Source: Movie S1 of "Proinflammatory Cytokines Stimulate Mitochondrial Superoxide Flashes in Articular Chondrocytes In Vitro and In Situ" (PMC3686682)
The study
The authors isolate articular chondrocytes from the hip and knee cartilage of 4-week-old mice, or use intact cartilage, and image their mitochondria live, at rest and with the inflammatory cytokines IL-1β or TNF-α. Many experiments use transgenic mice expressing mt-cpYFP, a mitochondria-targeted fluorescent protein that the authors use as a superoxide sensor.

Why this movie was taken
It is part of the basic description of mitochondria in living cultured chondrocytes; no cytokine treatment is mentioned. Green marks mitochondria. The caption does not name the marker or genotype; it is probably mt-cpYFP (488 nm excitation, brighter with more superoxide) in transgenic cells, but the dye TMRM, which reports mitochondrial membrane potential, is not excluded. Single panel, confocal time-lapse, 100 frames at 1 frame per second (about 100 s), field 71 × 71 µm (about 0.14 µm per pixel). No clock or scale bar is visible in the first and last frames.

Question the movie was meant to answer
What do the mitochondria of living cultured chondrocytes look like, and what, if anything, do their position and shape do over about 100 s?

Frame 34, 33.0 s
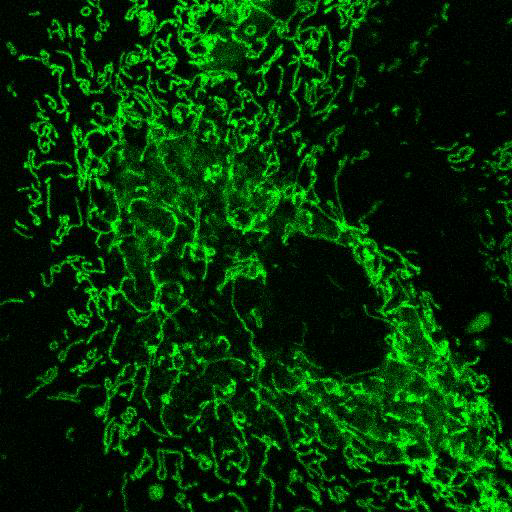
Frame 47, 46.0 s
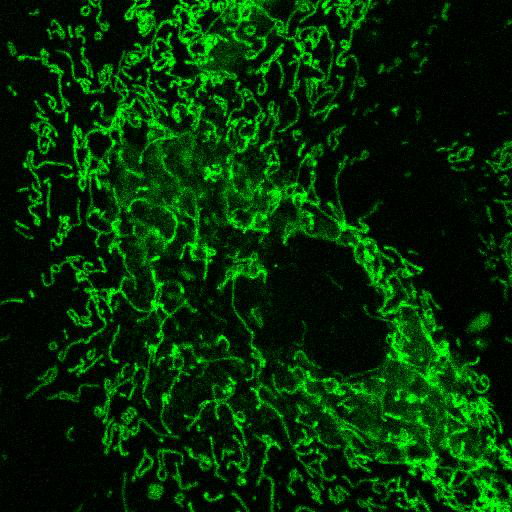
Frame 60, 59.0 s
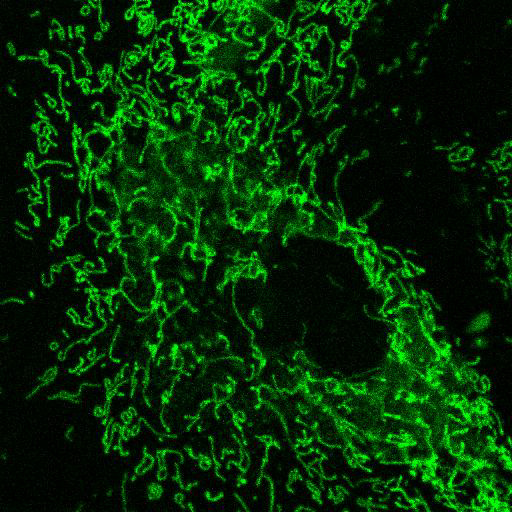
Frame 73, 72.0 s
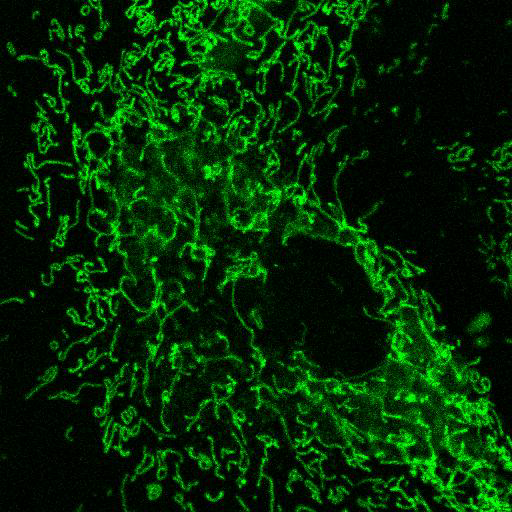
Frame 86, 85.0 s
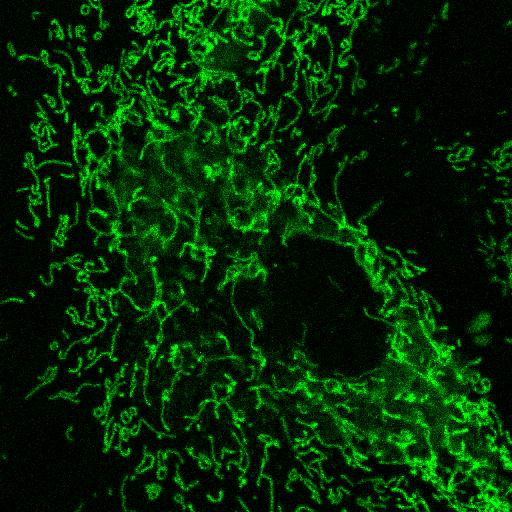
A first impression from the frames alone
A mitochondrion thins at one point, parts, and its ends separate quickly, then slow almost to a stop. Seen (from the full-frame notes): the thread dims locally from about 26 s and parts by 32-33 s. The gap is about 0.4 µm at 33 s, 1.1 at 46 s, 1.5 at 59 s, 1.8 at 72 s and just under 2 µm at 85 s. One end draws back while the facing cup hardly moves, then the cup curls by itself. Known: Drp1-driven fission thins and cuts tubules in other animal cells. Inference: the decelerating, one-sided opening resembles elastic recoil of a tubule held under tension, with the cup anchored more firmly. Anchoring that holds the population still could also store the tension released by a cut. Parting of two organelles that only touched is not excluded.

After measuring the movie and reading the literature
Two mitochondrial ends part slowly at an existing notch
In one resting cartilage cell, a bent thread-like mitochondrion (or two touching end to end) comes apart at a dim notch that was already there when filming began, and one end then moves away slowly and slows down, which ordinary movement can explain without stored tension.

The event is real, but there is one of it, it begins differently from how it was described, and its cause is untested. Near the lower edge of the field a cup-shaped piece and a long thread look like one organelle until about 30 s. The gap then opens to 0.4 µm at 32 s, 1.1 at 47 s, 1.4 at 59 s, 1.7 at 71 s and just under 2 µm at about 85 s, as the first reader estimated. Drift is at most 0.35 pixel and bleaching is smooth.

The claim that thinning begins at about 26 s fails. A notch lies at the same point in 28 of 28 frames before parting and only deepens sharply after 28 s. Blur of two ends 0.15 µm apart would look like this, but so would a lasting constriction, and comparable notches occur in about a quarter of 64 other segments. Fission and the parting of two touching organelles cannot be told apart in one plane with one matrix marker. A second cup-and-thread pair in the movie looks like a parting but was never joined.

The motion is one-sided and slows. An exponential of 26-29 s fits far better than a single line, but a steady glide that nearly stops at about 64 s fits almost as well. Recoil of a taut tubule should start straight and fastest at release; this thread is bowed, straightens later, and its tip is fastest about 10 s after parting. Slowing is not special: 16 of 25 other moving tips also travelled more in the first half of the minute than in the second. Two results cut the other way. The focal displacement is among the largest, 2nd of 26 moving tips, and the nearest neighbour, which moved a similar distance, did not clearly slow. The thread's signal per micrometre rises by 20-25%, so some shortening is likely beside sliding beyond the image edge. Recoil is therefore unsupported, not disproved.

No clean case was found in 0 of 4 other movies, a weak negative. The paper says only that Movie S1 shows motility and changing shape, and none of its Figures 1-5 or S2 shows this event. Mitochondria splitting in living cells is established (PMC3359327), as is force-driven fission (PMC10998583). What is left as new is one gap curve in a chondrocyte. I rate it as an ordinary event with an unsupported mechanical reading. A z-stack, a photoactivated matrix label and laser cutting would settle it.

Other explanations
(a) Elastic recoil of a tubule held under tension and cut (about 8-10%). For: slowing, exponential fit, nearly fixed facing tip, large displacement, possible shortening. Against: bowed, not taut, beforehand; tip not fastest at release; glide-then-stop fits nearly as well; slowing is common among moving tips (16 of 25 others). Release of bending is not excluded. (b) Fission at a lasting constriction (about 45%): for, the junction held its place while the cup side reshaped in f1-20; against or neutral, no fission marker, and notches as deep by a coarser measure are the minimum in about 25% of 64 segments. (c) End-to-end contact parting (about 35%): for, the notch with brighter ends (147 and 124 against 75) equals the blur of ends about 0.15 µm apart, and 1 other cup-and-thread pair in S1 sat about 0.55 µm apart, never joined, and moved to 0.82 µm; neutral, the left/right brightness correlation was -0.05 and noise-limited. (d) Continuity at another depth (about 8%): tips stay sharp and signal per µm does not fall, but it is a single plane. (e) Drift, bleaching or display artefact (under 2%).

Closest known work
Nearest opened: PMC3359327 (passages read), which counts mitochondrial fission and fusion in living HeLa and mouse fibroblasts, including fusion followed by fission, checked in 3D and with photoactivated GFP. Same: one mitochondrion seen to become two. Differs: cell type; no gap kinetics in the passages read. PMC10998583 (passages read): tensile force drives fission of thin pulled tubules, and uncut tubules can retract; differs because here no tubule is pulled out and the thread is bowed. PMC9626967 (passages read): review of transient contacts that open and close. PMC2771091 (kiss-and-run, 2009) could not be opened. Left as new: only the gap-against-time curve of one event in a chondrocyte. Nine searches found no paper on recoil of divided mitochondria in chondrocytes, which is not proof of absence.

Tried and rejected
The first tracing searched too wide a window and gave false minima at the image edge; its values before f25 and after f66 were replaced by checks. Gap readings near f95-98 (3.06 µm) are a segmentation break and were left out of the fits. Withdrawn after checking: my earlier statement that the neighbour's end slows like the focal one; a check positions suggest slowing over f27-99, but a check finds near-constant speed over 32-92 s. That neighbour also lay close to another bright body at f1-11, separated by a dark gap, so its own earlier contact is unknown. By the coarse tracker of a check the focal slowing is weak (rms 0.144 against 0.172), and none of 26 tips reached an exponential rms below 0.6 of the line's, so that tracker is too coarse to rank curve shape; only the half-against-half count is used. Brightness correlation across the junction was too noisy. A second apparent parting at (335,477) was never joined.

